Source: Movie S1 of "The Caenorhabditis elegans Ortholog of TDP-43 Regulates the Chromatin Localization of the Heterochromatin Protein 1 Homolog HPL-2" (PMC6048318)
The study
The authors work with the nematode Caenorhabditis elegans and test what TDP-1, the worm counterpart of the human RNA-binding protein TDP-43, does in RNA interference and at chromatin. They combine a tdp-1 deletion, tdp-1(ok803), with a mutation in the nuclear RNAi factor NRDE-3, nrde-3(gg66), and compare the strains.

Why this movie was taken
It is one of a pair of representative movies accompanying a thrashing assay, in which body thrashes in liquid are counted by hand for 30 s. S1 is wild type; S2 is the tdp-1(ok803);nrde-3(gg66) double mutant. This one is probably the wild type. A single 1-day-old adult, grown at 25°C from the embryo, is filmed under magnification in M9 buffer. There is one panel and no fluorescent marker; the worm appears dark on a pale background. Frame interval and scale are not given.

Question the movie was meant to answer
How does an adult worm of this genotype move in liquid, and how often does it thrash?

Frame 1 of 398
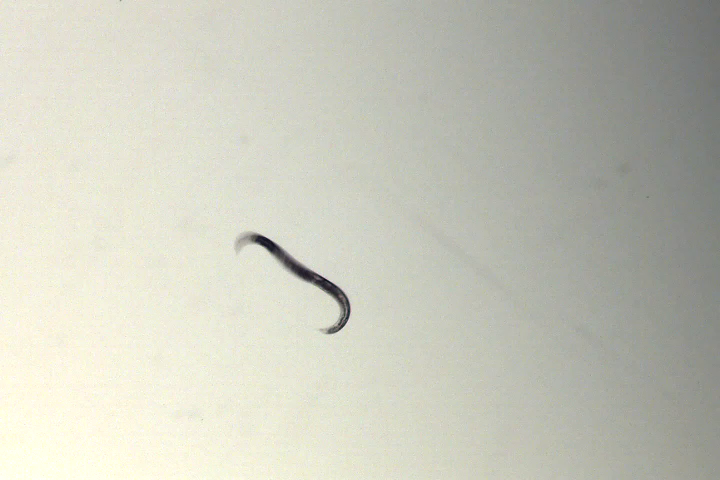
This system is a motor circuit that bends a body: in *C. elegans*, excitatory cholinergic motor neurons contract body-wall muscle on one side, while GABAergic neurons relax the opposite side. Stretch-sensitive feedback passes each bend to the next segment, and the pressurised body and elastic cuticle help it spring back. In liquid, known wild-type worms swim with rapid alternating dorsal and ventral bends, so thrash rate reads out neurons, synapses, muscle and energy supply together. The assay asks whether losing TDP-1 and NRDE-3, which act in RNA handling and nuclear RNAi, impairs that output; the file order points to the wild-type reference, but nothing in the frame says whether this worm is wild type or the double mutant.

The worm is already holding active bends. Both ends curve toward the same side while the midbody is nearly straight, so muscle tone differs along the body, as expected of a bending wave caught in passage. The pale, smeared end is probably the head, because the transparent pharynx lies ahead of the dark, granule-filled intestine; its blur suggests it is sweeping fastest. The more sharply resolved posterior is deeply curled. One frame cannot give the direction of the wave or the thrash rate.

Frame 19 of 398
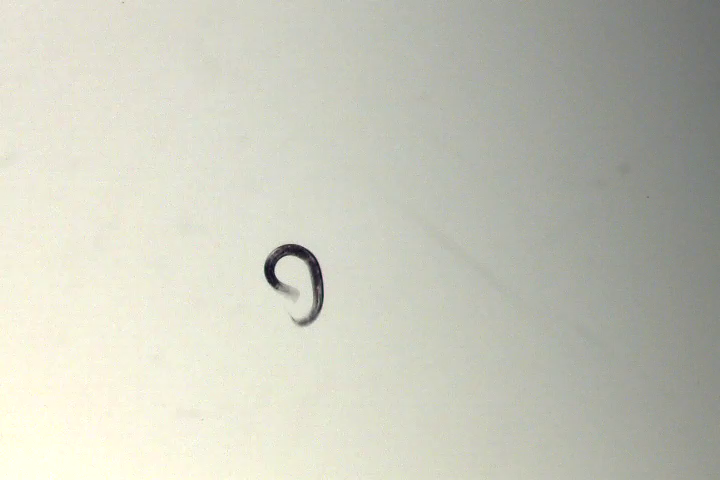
The motor circuit is driving one bend from the probable head backward, the order expected for forward swimming. The anterior body tightens first, and its curvature then spreads into the midbody while the straighter region behind it shifts toward the tail. By the end, most of the body forms a deep C toward one side, with the tail still hooked the same way. Muscle on the inside of that curve is probably contracting under cholinergic drive while the outside muscle relaxes, with stretch feedback recruiting segment after segment.

The anterior curl peaks around frames 15–18, with the tip folded inward, and then the head swings outward, blurred, and straightens while the body behind it stays bent. Drive to the head muscle on the inner side has probably eased, but the head has not curved to the other side, so this is not yet an opposite stroke. The bend took roughly 15 frames to build, but without a frame interval this gives no thrash rate, and neither a full cycle nor the genotype can be judged yet.

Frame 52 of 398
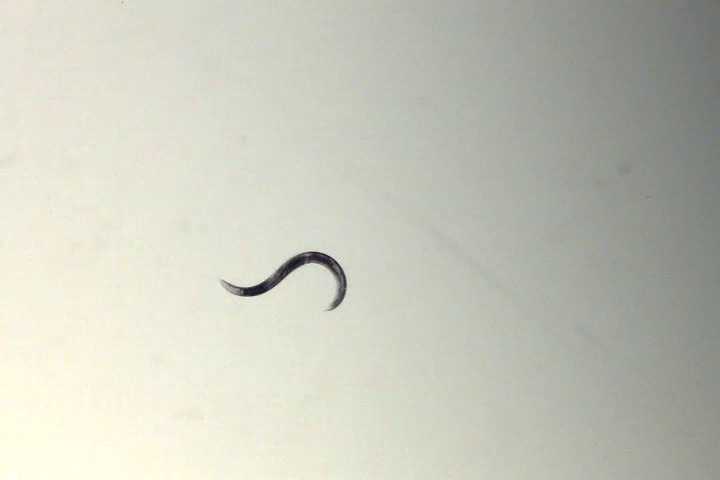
The motor circuit holds one deep bend, then switches sides from the head backward. Most of the body first closes into a ring, with the probable head reaching the tail, so muscle on the inner side is probably still shortened along nearly the whole length. The head then swings out past the tail, the anterior straightens, and after about frame 41 it unrolls quickly. By frame 52 the anterior curves the opposite way while the posterior keeps the old bend. That S-shape supports head-to-tail propagation, and the clear anterior tip ahead of the dark intestine fits a pharynx. Cholinergic drive has probably changed sides in front, with GABAergic inhibition releasing the old side.

The head had straightened by frame 19 but changes sides only at about frame 42, so release of the old bend and the start of the opposite stroke are separate steps here. The long coil resembles a deep turn or pause more than steady thrashing, but without a frame interval it says little about genotype.

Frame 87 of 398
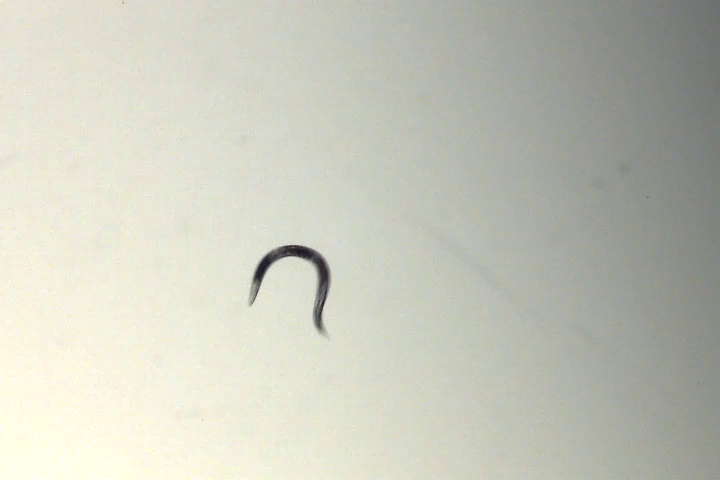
The motor circuit starts to pass the anterior bend rearward, loses it before the midbody, and then changes pattern. The head deepens the bend until about frame 63, then straightens and curves slightly back the first way by about frame 70, so drive to the head has probably changed sides. The bend it leaves sits behind the head, flattens there and is nearly gone by frame 76, while the posterior holds its opposite curve throughout. Muscle farther back was probably recruited too weakly to carry the stroke to the tail.

The body then moves quickly. By frame 81 it folds into one arch on the side of the old posterior bend, and by frame 87 the arch includes the anterior body while the tail flicks the other way. Curvature therefore seems to shift from tail toward head, as in backward swimming, which other work links to AVA interneurons and A-type motor neurons (PMC5780044). A head-started stroke merging with the old bend could look similar.

The clear tip ahead of the dark intestine and the whip-like opposite end support the head assignment. The head-to-tail order seen until now seems to give way here, so the worm is changing pattern rather than thrashing steadily.

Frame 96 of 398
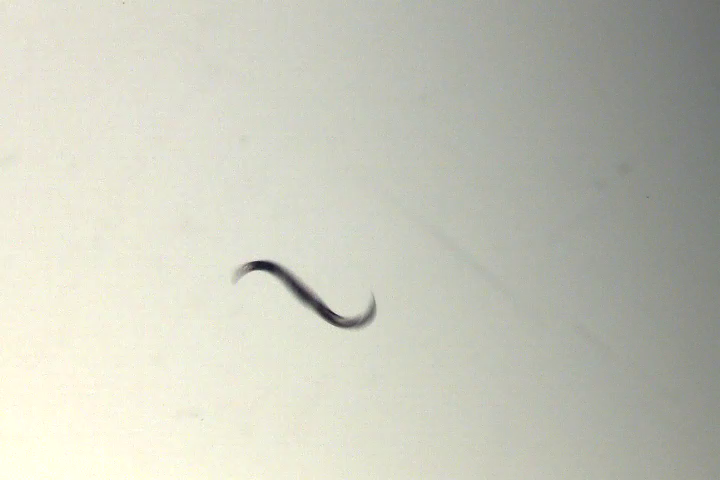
The motor circuit now sends a new bend from the tail toward the head, which strengthens the reading of backward swimming. The tail flick at frame 87 grows into a full opposite curve. The point where curvature changes sign moves from near the tail to the midbody by frame 96, and the old arch shrinks ahead of it into the anterior body. Because the new stroke starts in the tail, it argues against my alternative of a head-started stroke merging with the old bend.

Muscle on the new side is probably being recruited segment by segment from the rear by A-type motor neurons, while GABAergic inhibition and the elastic cuticle help release the old side. Direction still rests on taking the blunt, clear tip as the head and the whip-like end as the tail; if these were swapped, this would be forward swimming.

The posterior has switched sides within about nine frames, much faster than the earlier long coil, so the worm is capable of quick alternation. Half a cycle still gives no thrash rate or genotype verdict.

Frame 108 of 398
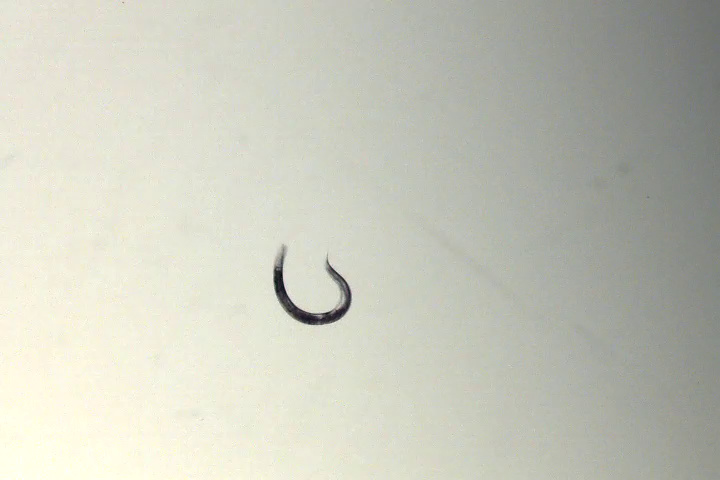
The motor circuit carries the tail-started bend through to the head, completing one backward-travelling stroke. The old arch, confined to the anterior body at frame 96, flattens by about frame 100. The head then swings across, and by frame 104 nearly the whole worm forms one deep C on the new side. The head is the last part to switch, as expected if A-type motor neurons recruit muscle from the rear forward.

The tail is already starting the next stroke: its tip straightens and by frame 108 recurves outward while the midbody stays tightly bent. Excitation has probably changed sides there, with GABAergic inhibition and cuticle recoil releasing the old side. A second tail-led reversal strengthens the case for backward swimming. The sharp border between the clear, blunt end and the dark intestine, opposite a finely tapered tail, also supports the head assignment.

Tail reversals at about frames 87 and 108 suggest a half-cycle near 20 frames. Rhythmic alternation is emerging, but without a frame interval it cannot be compared with a known thrash rate.

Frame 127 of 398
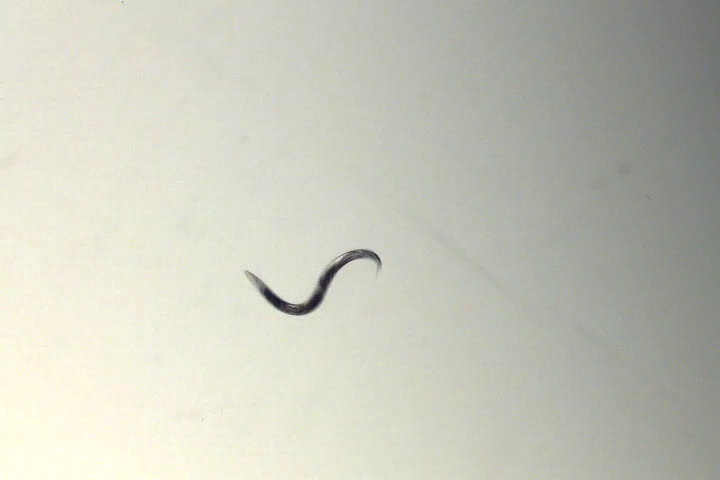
The motor circuit stalls in the deep bend, then releases it abruptly while the tail-started bend spreads forward. Until about frame 117 the midbody keeps its C and the head curls further inward, so muscle on the inner side is probably still active as the backward-travelling stroke finishes in the head. The tail tip stays recurved but recruits little of the body ahead of it.

Between frames 117 and 124 the body springs open. Both ends blur at frame 121, then the posterior forms a full opposite bend while the old one shrinks into the anterior half. Forward spread from the tail again fits backward swimming, with A-type motor neurons probably driving the new side. The head straightens at the same time without forming an opposite bend, so GABAergic relaxation and cuticle recoil may contribute there.

The pause weakens my inference of a regular rhythm: the 20-frame half-cycle includes holding time, with the actual switch taking only a few frames.

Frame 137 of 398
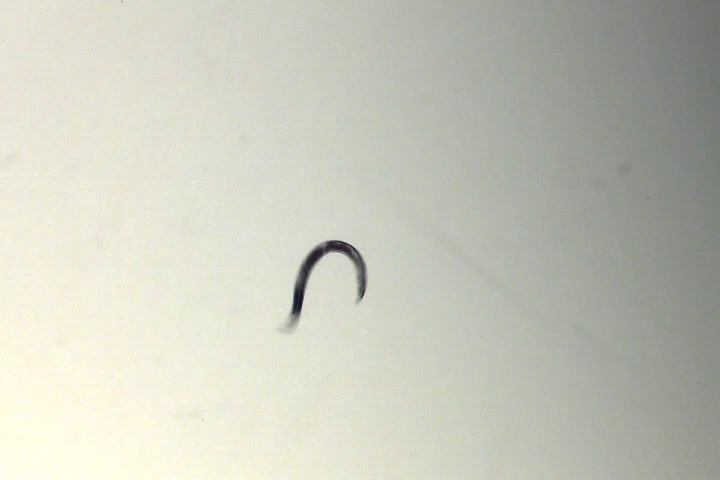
The motor circuit carries the tail-started bend forward again after another brief hold. The posture barely changes until about frame 130. The posterior arch then deepens and takes in the midbody, and the point where curvature changes sign moves toward the head. By frame 137 the old bend survives only at the blurred, clear head tip, which is still moving, so the stroke is not quite complete.

The head's straightness at frame 127 was temporary: the old bend moves into it around frames 132–135 before being squeezed out. That fits a wave arriving from behind better than the simple relaxation and recoil I suggested earlier. A-type motor neurons probably recruit the new side segment by segment, with stretch feedback helping the handover.

The tail has not switched sides again, although about 29 frames have passed since it last did, against roughly 20 before. Holds between fast switches thus make the rhythm irregular here.

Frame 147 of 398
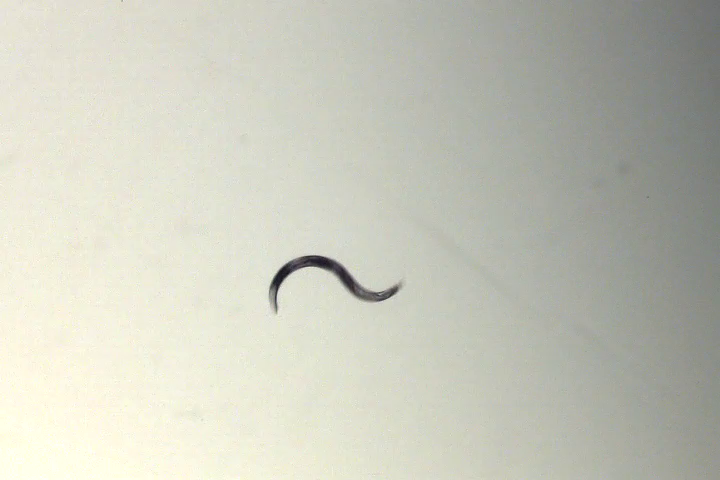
The motor circuit finishes one backward-travelling stroke in the head and starts the next in the tail almost at once, without the hold that preceded the last two switches. By frame 139 the head has given up the old bend and joined the main arch, while the tail tip is already flicking outward. The tail straightens by frame 142, recurves by 144, and by 147 the posterior third forms a full opposite bend, pushing the arch into the anterior body, where the head now curls inward.

This third tail-led reversal further supports backward swimming. In other work, A-type motor neurons can oscillate themselves, so those near the tail may be pacing these strokes, with stretch feedback passing each one forward.

The tail switches at about frames 87, 108 and 139 give half-cycles near 21 and 31 frames. The switch itself remains fast, so the interval between strokes probably varies more than muscle speed does. This still does not resolve genotype.

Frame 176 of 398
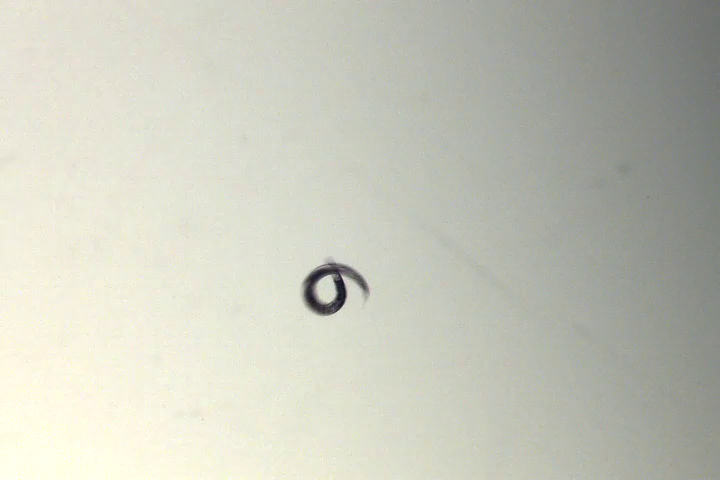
The motor circuit appears to switch from backward swimming to a head-led deep turn. The tail-started bend of frame 147 stalls instead of travelling forward. The head curls further inward through frames 152–157, and its bend then spreads rearward. By frame 161 the opposing curve survives only near the tail tip, and by 171 the tail has joined the anterior bend. At frame 176 the clear head tip crosses the body and projects beyond it, closing a loop.

In other work, reversals often end in a ventral omega turn, as command shifts from AVA and A-type motor neurons toward forward drive and head motor neurons such as SMD and RIV bend the head strongly. That sequence probably fits here, although ventral and dorsal sides cannot be distinguished.

My frame 147 expectation of another backward stroke was wrong, so tail pacing applies only to the earlier bout. A turn that reorients the worm also uses time without alternating thrashes, so low counts need not mean weak muscle.

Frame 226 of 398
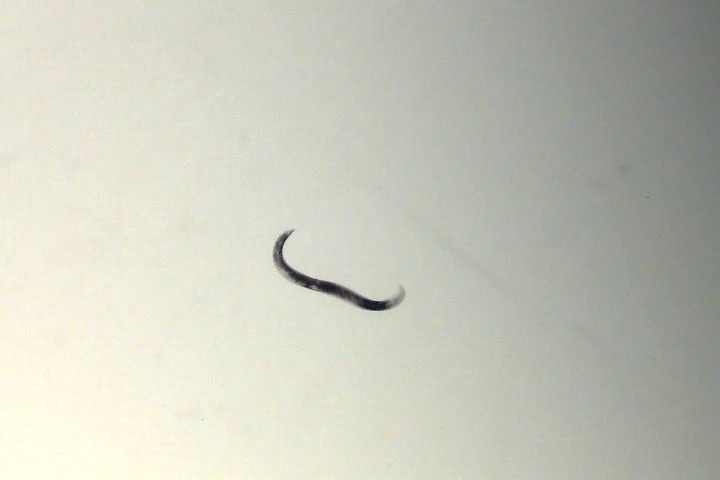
The motor circuit leaves the deep turn on its second attempt and resumes head-led bending, probably toward forward swimming. The head first swings out of the loop by frame 184, but curls back toward the same side by 193, and the body closes into a ring at 201. By 209 the head has swung out again, and by 218 the anterior half carries an opposite bend while the posterior keeps the old one. At 226 the blurred head has already curved back to the first side, with the opposite bend surviving as a shallow curve in the midbody.

Alternating drive to the neck, with B-type motor neurons passing each bend rearward through stretch feedback, could produce this order. The tail has not yet reversed, so full propagation is unproven; the shallow midbody bend could also reflect passive unrolling.

Re-coiling weakens my reading of a single omega turn. It resembles the earlier coil-and-unroll sequence, so repeated coiling may lower the thrash count, whatever the genotype.

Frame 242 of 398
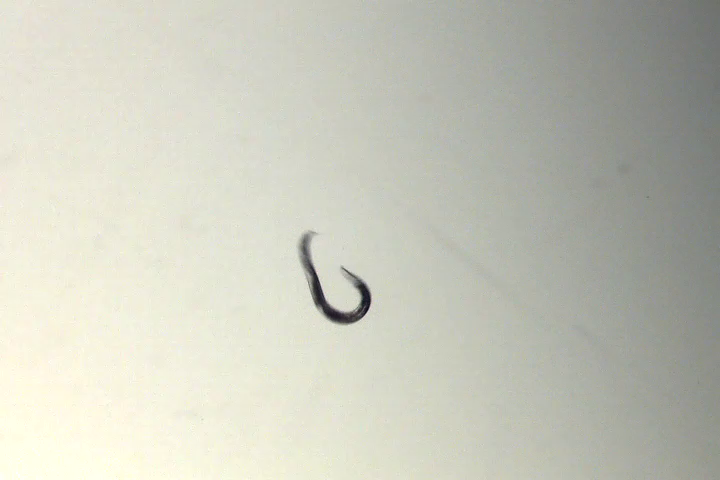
The motor circuit deepens the head-led bend and passes it rearward, so forward swimming is probably resuming. The curve confined to the anterior at frame 226 takes in the midbody by about 234, then tightens into a hook by 242, so muscle on its inner side is probably still being recruited. B-type motor neurons, relaying bends rearward through stretch feedback, could drive this spread.

The shallow opposite bend flattens rather than growing. The straight zone it leaves shifts toward the tail and squeezes the old bend into the tail tip, which blurs into motion at 242. Rearward travel of both zones argues against the passive unrolling I considered, but with almost no opposite curvature left, the return stroke has effectively faded on the way.

The leading end tapers to a fine point at frames 234 and 242, yet it is the same blunt, clear end that led out of the loop, and the front of the dark intestine still borders it. It is therefore the head, probably looking sharper only in this view, and the direction of travel is forward.

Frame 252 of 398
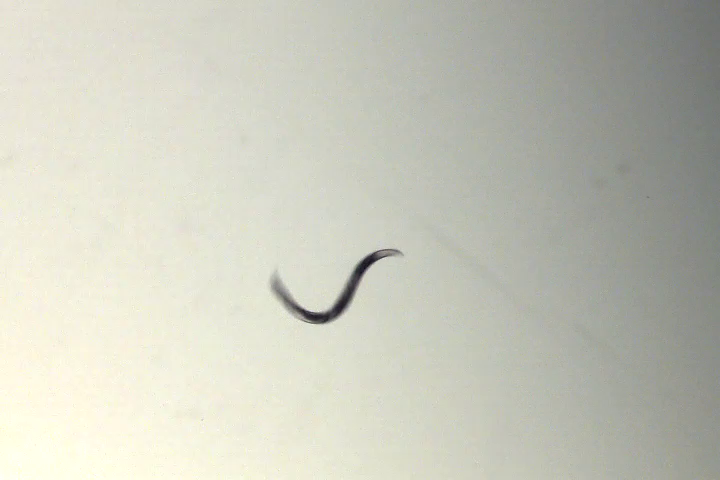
The motor circuit holds the hook, then starts the opposite stroke at the head and passes it rearward, as in forward swimming. The posture barely changes until frame 245. The head then swings out and by 248–250 already curves the opposite way. At 252 its bend is well formed, while the old bend has broadened and moved toward the tail. Excitation has probably changed sides in the head first, with GABAergic inhibition releasing the old muscle behind it.

The tail also swings outward around frame 248 without forming a clear new bend, so elastic and fluid forces may help open the body there.

The leading end looks finely pointed, but it is continuous with the blunt, clear head seen earlier, so B-type motor neurons rather than the A-type ones of the backward bout probably carry this stroke. The switch takes about five frames after the hold, so fast reversal remains intact, and it is the pauses between strokes that lengthen the cycle.

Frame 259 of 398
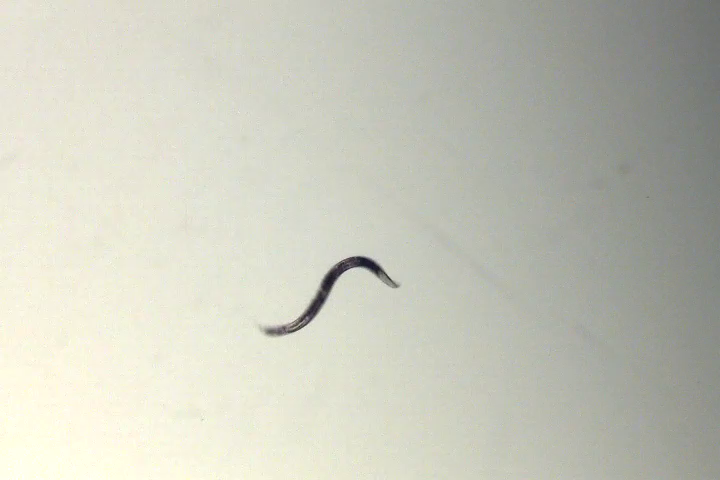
The motor circuit carries the head-led stroke through the anterior half of the body, without the hold that preceded it. The new bend, confined to the leading third at frame 252, becomes a full arch by about 257. The old bend shifts toward the tail and flattens into a shallow curve by 259. Muscle on the new side is probably recruited segment by segment through stretch feedback, while GABAergic inhibition releases the old side. The tail, still blurred, has nearly straightened but not reversed, so the stroke is unfinished.

At 259 the head tip flicks slightly outward, perhaps starting the next stroke about eleven frames after its last reversal. That would be faster alternation than the earlier 20–31-frame half-cycles measured at the tail, though near-identical neighbouring frames make such counts approximate.

The head-first order again fits forward swimming driven through B-type motor neurons. The body gains little ground, as expected if strokes do not reach the tail with enough amplitude to push against the fluid.

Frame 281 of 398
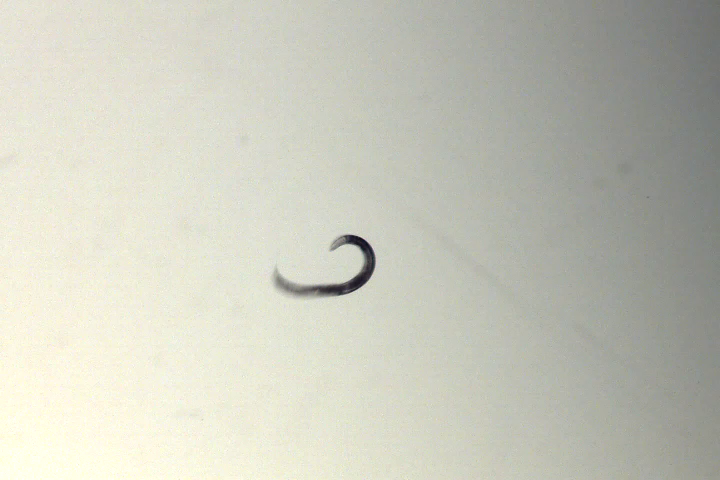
The motor circuit reverses at the head before the previous stroke finishes, then builds a deep bend on the new side. The outward flick at frame 259 was a real start: the head sweeps across by 263, and by 266 the old arch has nearly vanished. The arch shifts back toward the midbody but fades as it goes, and the tail never gives up its shallow curve. The stroke of frame 259 therefore died out before reaching the tail, probably because the early reversal cut its drive and left GABAergic inhibition and cuticle recoil to straighten the body.

The new bend then tightens into a hook by 277 and spreads toward the midbody, probably through stretch-coupled recruitment of muscle. By 279–281 the tail is swept quickly and curls toward the same side, so the two bends are merging into a C, as before the earlier coils.

The head alternates faster than the whole body follows, so a thrash count would depend on which part is scored. The clear head leads each stroke, as in forward swimming, although bends on one side lose most of their depth before the posterior.

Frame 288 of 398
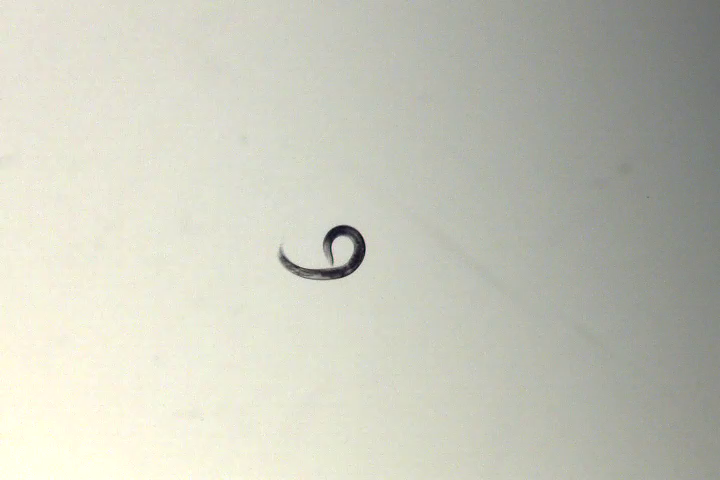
The motor circuit keeps driving the same side and winds the anterior half into a tight coil instead of starting another stroke. The head folds inward steadily, and by frame 288 it almost touches the midbody. Muscle on the inner side there is probably still shortening under sustained cholinergic drive, with GABAergic inhibition keeping the outer side slack. The straight midbody also begins to bow the same way, so recruitment may be spreading, though much more slowly than the bend deepens in front.

The tail stops its fast sweep by about frame 283 and then keeps a shallow curve without reversing. The merging I described at frame 281 is therefore uneven: the whole body bends to one side, but nearly all the new curvature is in the anterior half.

This resembles the start of the earlier coils, which supports repeated deep bending as a feature of this worm's swimming. The coiling end is the clear head that led the preceding strokes, and the other end keeps a fine, free tip, so a head-led turn is the better reading than a tail-led curl.

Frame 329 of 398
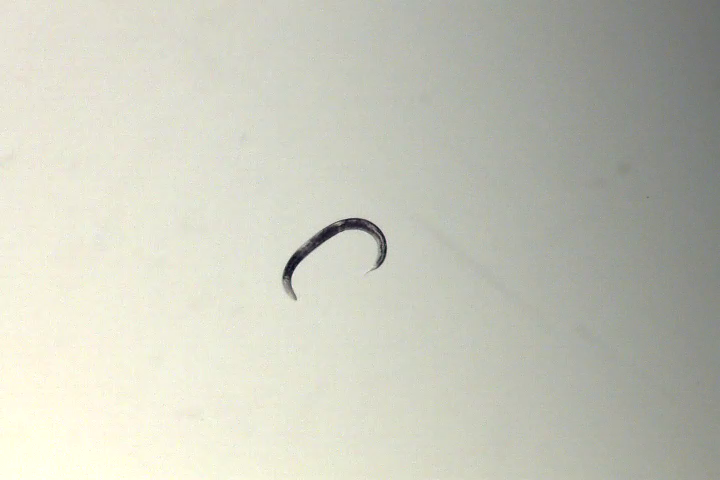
The motor circuit completes a head-led coil, escapes it and swings the head back toward the same side. By frame 302 the head has wound against the body. It then slides across, projects beyond it from about 304, and unrolls rapidly by 322 into an S-shape with a shallow opposite bend behind the head. Sustained cholinergic drive has probably lapsed or switched sides there, with GABAergic inhibition and cuticle recoil helping the release.

At 329 this end is blunt and clear ahead of the dark intestine, as a pharynx-bearing head should be, while the other ends in a fine, whip-like tail. That fits the head-led, forward strokes seen before the coil.

The head has already curved back by 329, leaving the midbody nearly straight; the opposite bend faded without clearly reaching the tail. This third coil-and-unroll sequence folds the body to the same side as the earlier ones. Repeated deep turning toward one side, whether ventral or dorsal, is probable, though a rolled body is not excluded, and it does not establish a genotype effect.

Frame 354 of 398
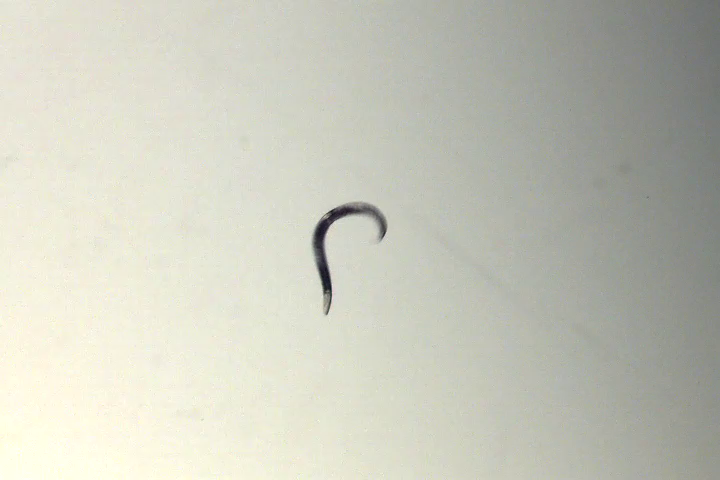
The motor circuit builds a head-led bend slowly, draws the whole body into it, then releases it abruptly at the head. The head curls inward by frame 337, and the straight midbody seen at 329 then bends the same way. By 346 the worm is an almost closed C with head and tail nearly meeting. Muscle on the inner side is probably recruited rearward through B-type motor neurons and stretch feedback.

By frame 350 the head has swung out, and by 354 the anterior third is nearly straight, with a slight opposite curve near the tip. The old bend survives in the midbody and posterior, whose blur shows it is still moving. This order supports forward swimming, with excitation probably changing sides first in the head.

The blunt, clear head and whip-like tail stay distinct, strengthening the frame 329 assignment. This time the head escapes without crossing the body, so a deep bend need not become a full coil. Whether the opposite stroke will propagate is not yet visible.

